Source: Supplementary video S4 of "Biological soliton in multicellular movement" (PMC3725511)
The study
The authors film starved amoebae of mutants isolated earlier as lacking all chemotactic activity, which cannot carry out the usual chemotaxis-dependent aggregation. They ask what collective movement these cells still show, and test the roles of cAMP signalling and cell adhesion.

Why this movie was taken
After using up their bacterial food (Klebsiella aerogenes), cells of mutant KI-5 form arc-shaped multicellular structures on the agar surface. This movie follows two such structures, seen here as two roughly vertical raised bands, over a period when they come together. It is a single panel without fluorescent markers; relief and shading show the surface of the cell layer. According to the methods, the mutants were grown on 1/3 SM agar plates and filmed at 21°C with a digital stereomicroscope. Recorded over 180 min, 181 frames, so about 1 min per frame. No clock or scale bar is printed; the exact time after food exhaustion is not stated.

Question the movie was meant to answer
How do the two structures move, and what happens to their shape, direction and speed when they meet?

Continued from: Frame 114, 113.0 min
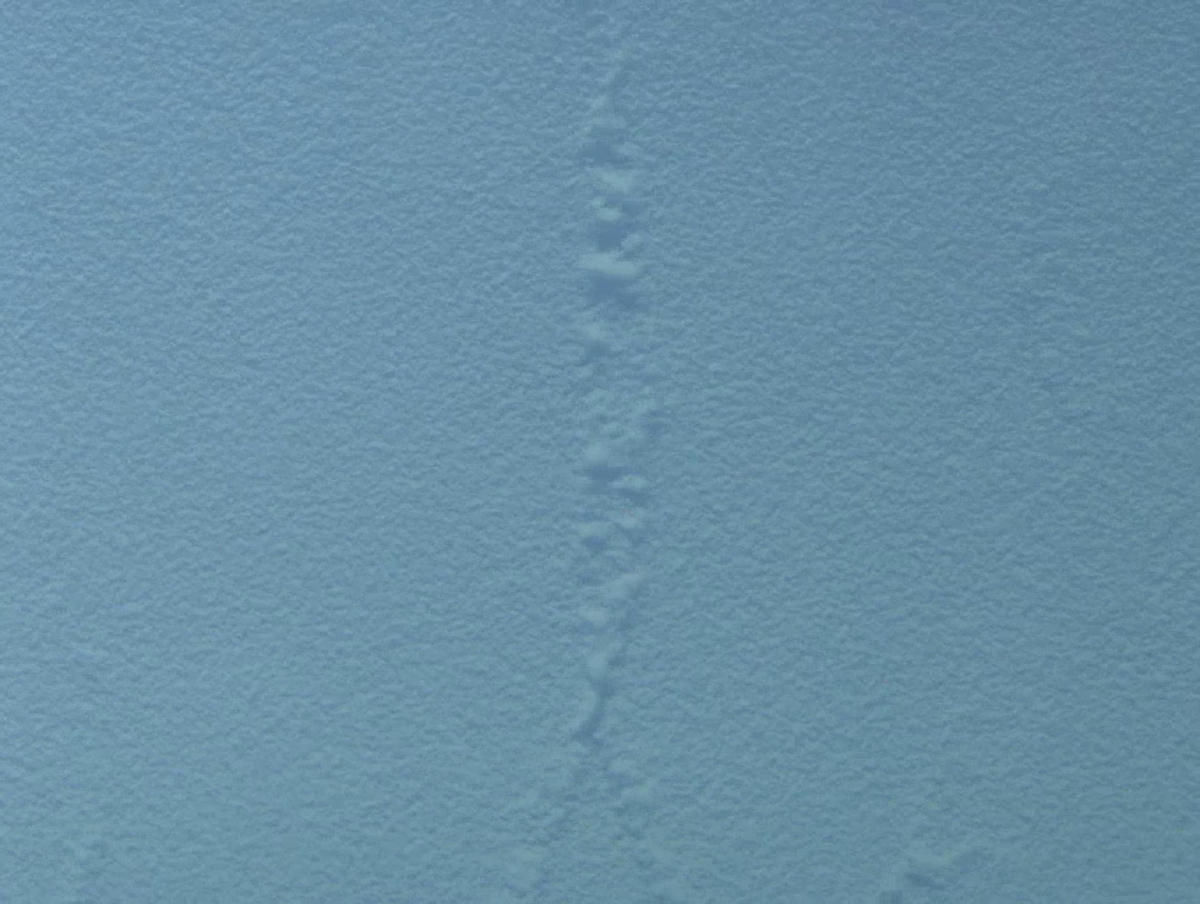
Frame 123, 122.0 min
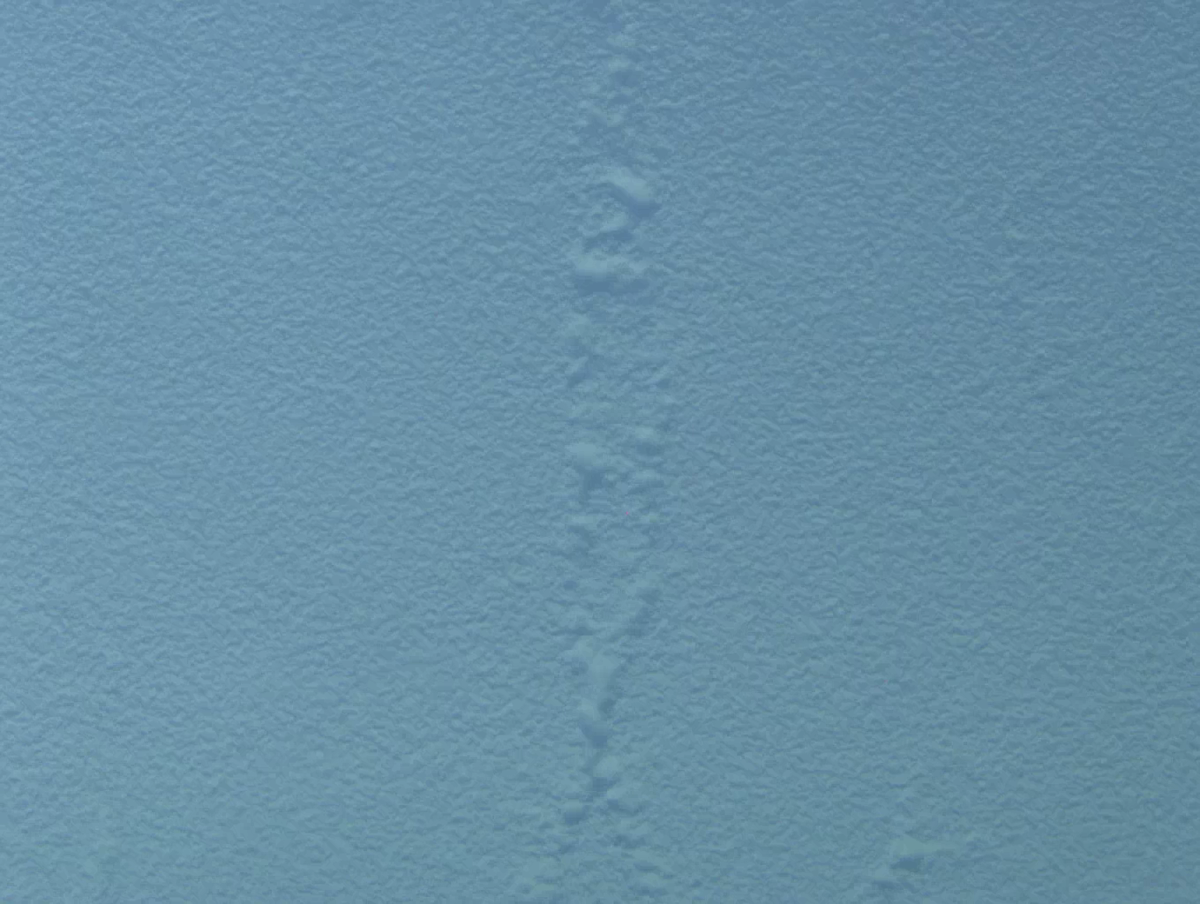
The amoebae in the middle of the shared line are now leaving it as two outgoing rows. Small lumps on opposite flanks have moved steadily apart over these nine minutes, widening the strip of flatter carpet between them, although one larger cluster still spreads partly across it. A sustained separation favours passage over the temporary repacking I allowed for earlier, but cells turning back at contact could still look the same.

The split is spreading along the line. Just below the middle, the two rows now diverge like a fork from the narrow ridge, while farther down the last arms are still zipping together. Above, large clusters remain drawn out across the line, one opening into a loop, probably because adhesion still links cells pulling in opposite directions.

The outgoing rows are lower and more broken than the incoming bands, so some cells may have been left in the carpet or have yet to regather. The lower piece of the far-right band keeps its heading.

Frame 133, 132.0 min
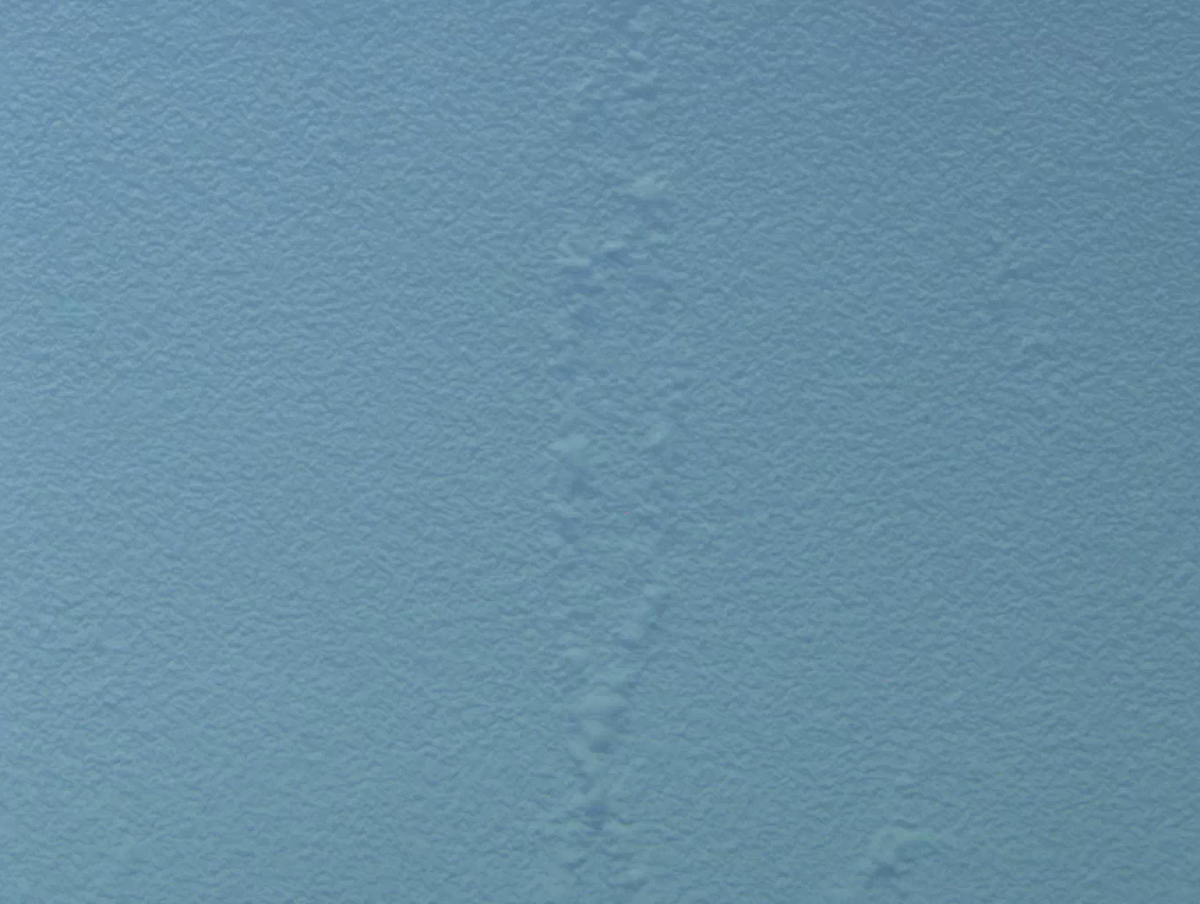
The amoebae in the upper stretch are now separating too, so the split is spreading upward as well as down. The large clusters that lay across the line there have broken up, leaving one pile on each flank and a thin bridge of small lumps between them. Probably adhesion held these clusters together until cells crawling in opposite directions pulled them apart.

In the middle, the cluster that still spanned the strip has withdrawn into the left row, and both rows have edged farther outward without turning back. The fork has moved down toward the last arms, which are still zipping together. In later work, KI cells follow the tails of neighbours they touch, and KI cells without the adhesion protein TgrB1 almost lose this behaviour and form no travelling bands (PMC7213982); such contact could keep each outgoing group aligned, though it is not tested here.

The upper far-right band is faintly visible again, so its fading was probably temporary flattening, and the low outgoing rows may likewise regather. The band that followed the lower left one has meanwhile almost flattened out without meeting any opposing front, so low relief alone need not be a result of collision.

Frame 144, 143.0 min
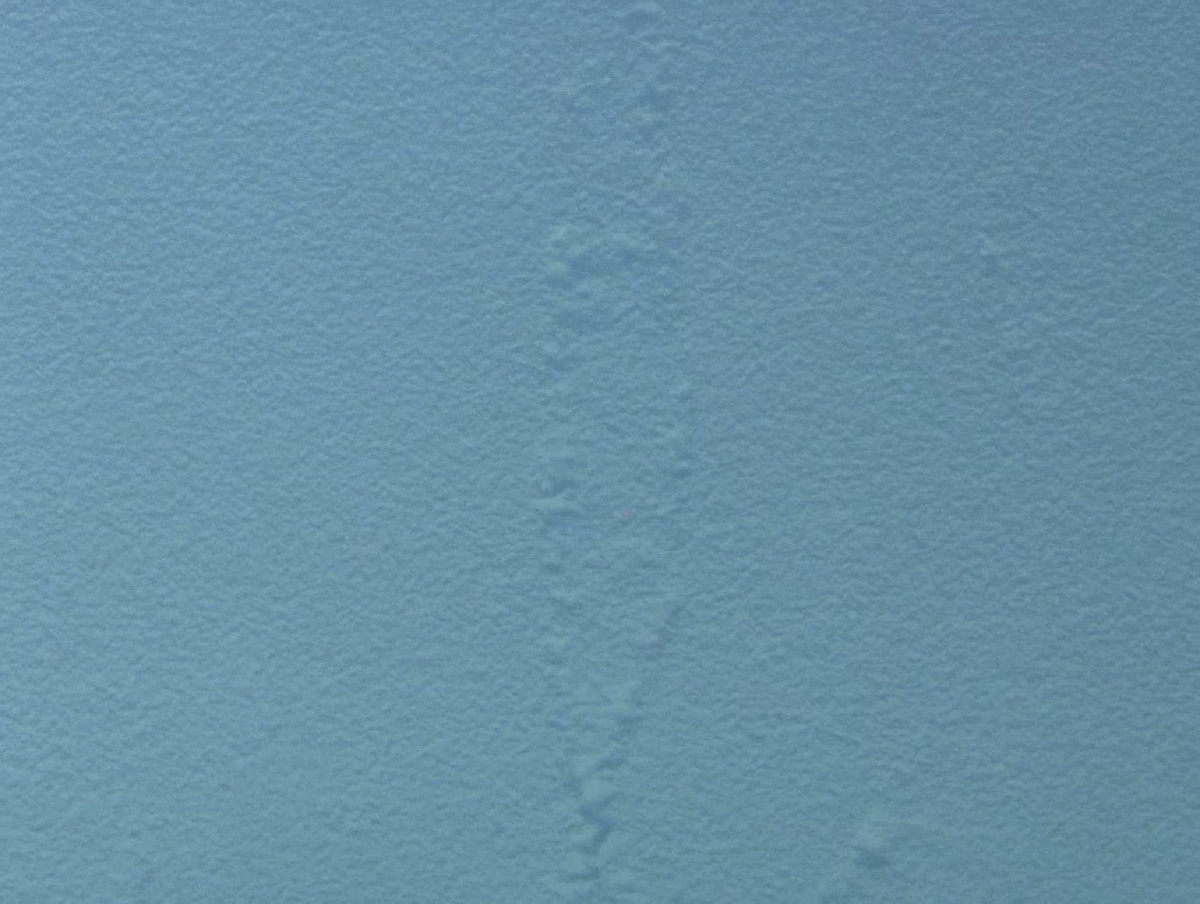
The amoebae in the middle continue outward as two rows, and the flatter strip between them has widened by roughly a third to a half. The left-going row advances somewhat less than the far-right bands that share its heading, and both outgoing rows have so far moved more slowly than the bands did on approach. The meeting therefore seems to have cost some speed without changing the headings. That still favours passage of the fronts, although cells that reversed and resumed crawling could match it.

The split has run well down the line, leaving only a short zigzag ridge at the bottom. Above it, the fork's right arm has smoothed from separate lumps into a thin, oblique edge, so cells there are probably realigning as a low continuous front. The right row in the middle remains low and broken.

Higher up, the bridge has not snapped: it has become an arched ridge still joined to the left row. Adhesion probably delays separation locally, while the freed stretches move on. Cells left behind could also repile there.

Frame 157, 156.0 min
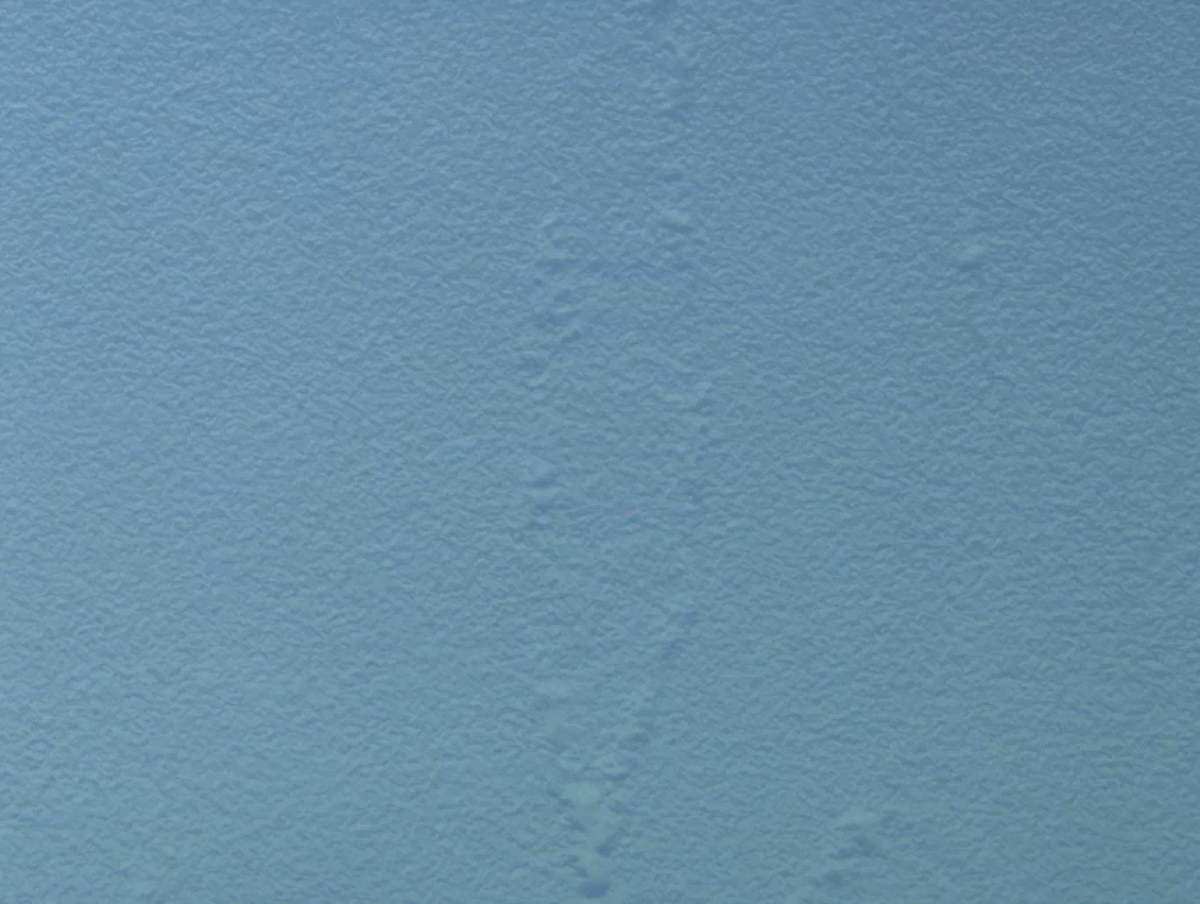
The amoebae keep crawling outward as two rows, and the flatter strip between them has widened by roughly another fifth in the middle. The left-going row has moved slightly less than the far-right bands on the same heading, but its edges are too ragged to call that a slowdown. Neither row turns back or is drawn toward the other, so any lasting adhesion across the strip must be weak.

The arched bridge higher up first straightened into a low line spanning both rows and has now largely flattened, leaving separate lumps on either flank. Its cells were probably pulled into the two rows or spread into the carpet.

At the bottom, the split has nearly run out of line: the zigzag ridge has opened above a broad lump into two arms, with only a short shared stretch below. The fork's right arm, smooth earlier, is fainter and more broken, so that alignment was temporary. On the upper left the row has almost vanished, probably by cells flattening or dispersing, so the outgoing fronts are not yet restored to their earlier relief.

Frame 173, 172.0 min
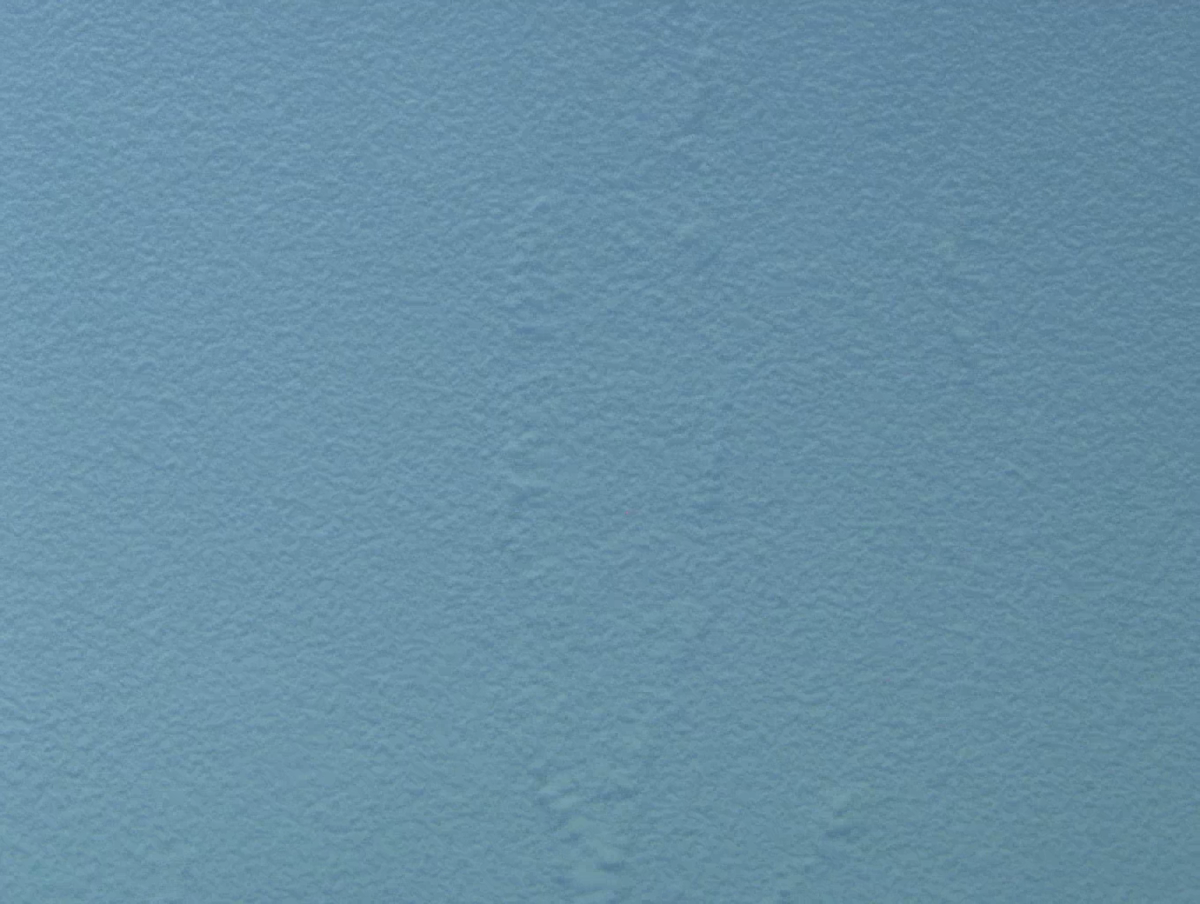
The amoebae in the two rows keep crawling apart, and the flatter strip between them has widened by roughly a third in the middle. The left-going row has moved about as far as the far-right bands on the same heading, so the lag seen earlier is shrinking, but it is still slower than the band that approached on this course. Held direction and partly recovered speed fit passage, although cells that reversed at contact still cannot be excluded without tracking.

In the upper left row, the broad lumps have become a finer, more aligned chain, and the upper right row also forms a fairly regular line. Cells are probably repacking behind shared headings, with contact keeping neighbours aligned, but both fronts remain low.

At the bottom, the broad lump has broken up as the arms spread, leaving a short, loose shared stretch. Separation is thus still following the order of meeting, with the last-joined cells parting last. The fork's right arm has mostly flattened.

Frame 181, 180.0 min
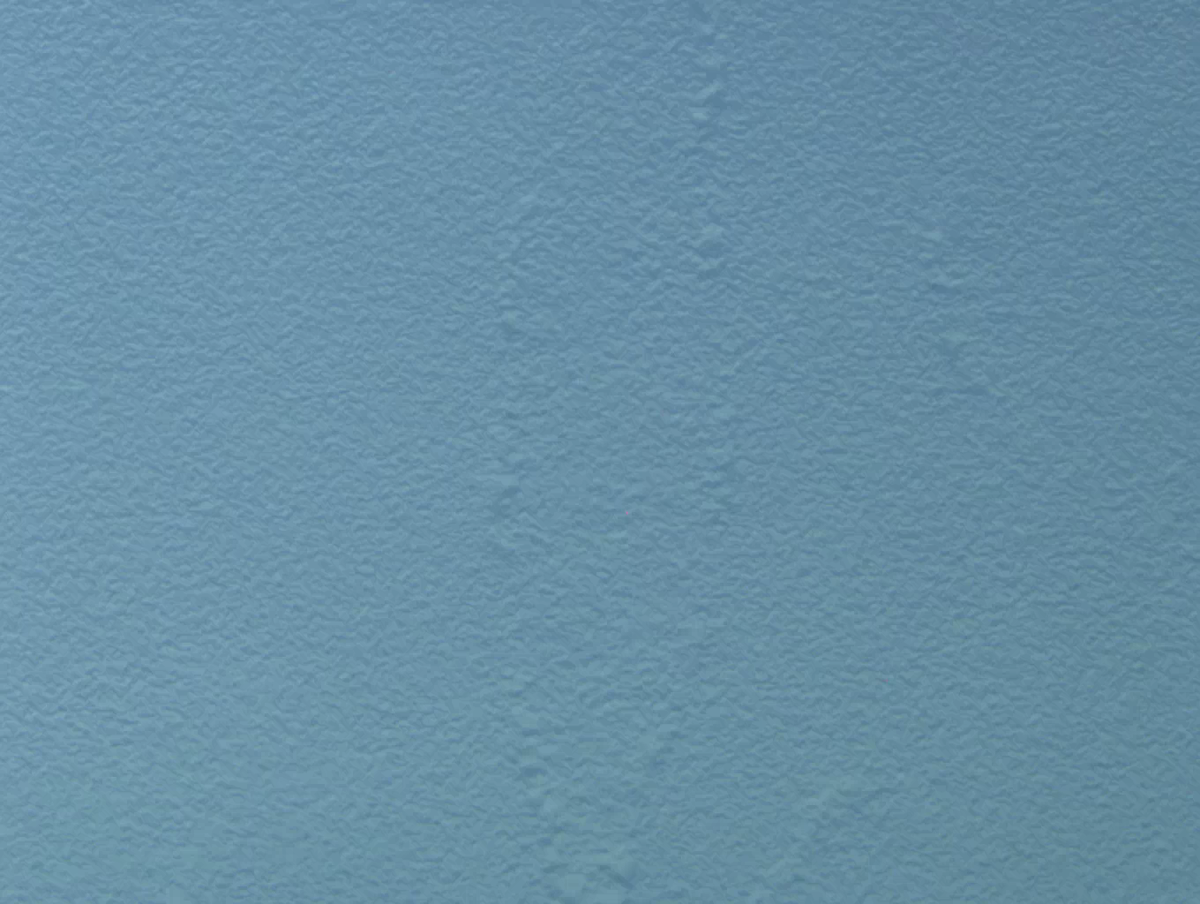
The amoebae in the two rows are still crawling apart as the movie ends, the strip between them having widened by roughly another tenth in the middle. The left-going row advances about as far as the far-right bands on the same heading, so it is keeping pace with its neighbours, although since separating both outgoing rows have averaged about a quarter slower than the approaching bands.

The upper right row has gathered into more compact lumps, while the finer chain I noted in the upper left row has faded into a low, patchy edge. Relief therefore keeps changing without altering heading, probably as adherent cells bunch and loosen. At the bottom, the arms keep opening and the remaining shared stretch is lower and looser, though not fully parted.

Taken together, the fronts met, overlapped and emerged on their original courses, lower, more broken and somewhat slower. Passage describes the fronts, but not necessarily their cells. In later work, cells join a KI band at its front and drop out at its back (PMC7213982). In a companion movie of colliding bands with labelled cells (video S13), some cells appear to cross and others to turn back. Contact probably restores a shared heading among whichever cells end up on each side.

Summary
Starved KI-5 amoebae, which lack chemotaxis, still form travelling fronts within a cell carpet. Each front is a row of lumps, probably adherent clusters that keep bunching and loosening while contact between neighbours holds a shared heading. From 0 to about 70 min the two bands crawled toward each other, convex sides leading, without clearly speeding up or turning. Contact began in the middle at about 72–78 min and spread along the line as the bowed fronts closed (80–96 min). They shared one narrow line without building a large mound. From about 105 min, clusters stretched across the line; by 113–122 min two rows were leaving the middle, and separation spread along the line in both directions. By 180 min the rows were well apart and still moving outward, lower, more broken and about a quarter slower than on approach, with a loose shared stretch remaining at the bottom. At the level of the fronts this is passage: they cross without fusing or stopping for long. In later work, KI bands likewise appear to pass through each other (PMC7213982).

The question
The movie answers this partly. Shape and direction are fairly clear at band level: the fronts approach (0, 43 min), overlap in one line (80–96 min), then emerge as two outgoing rows (122, 180 min). Speed is steady and equal during approach. After separation both rows average about a quarter slower, and their courses traced back meet some minutes later than the approach alone would predict, so the crossing costs a little time. The left-going row lags the far-right bands at first and about matches them by the end. The right-going row can be compared with the band that trailed the left one (from about 57 min): that band also slowed and flattened without meeting an opposing front, so not all the change need come from the collision. Relief is lost and not restored by the end. What this movie cannot settle is identity. In the companion movie with labelled cells (video S13), cells slow and crowd at contact; some then appear to cross and others to turn back, although crowding makes individual cells hard to follow. The fronts may therefore pass while exchanging cells.

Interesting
1. Bridges form during separation: clusters stretch across the line and an arched ridge persists until about 156 min. Cells of opposing fronts may adhere transiently, less strongly than neighbours sharing a heading. Moderately sure of the bridges, unsure of the cause. Colliding two bands labelled in different colours would show who sits in a bridge and who leaves with which row. Removing TgrB1 from all cells would not work, since KI cells lacking it form no bands (PMC7213982); lowering adhesion partly, or in a minority of cells, might.

2. Heading outlasts relief: lumps merge and split, and the upper far-right band nearly vanishes and returns, without changing course. Direction may be held in a low sheet of cells, with piles as a by-product. Other work adds that a band moves faster than its cells, which join at the front and leave at the back (PMC7213982), so the heading belongs to the band rather than to a fixed group. A companion movie (video S11) fits this: a front reaching agar cleared of cells breaks up and flattens. Fairly sure of the pattern, less of the explanation. Tracking sparsely labelled cells alongside height imaging would show whether lumps and cells move together.

3. Outgoing fronts are lower. Cells may be shed, swapped or simply flattened, and fronts that met nothing also faded in the same period. Unsure, since relief does not count cells. Counting labelled cells in each front before and after crossing, beside an uncollided front and with longer filming, would show whether fronts lose members and later regather.

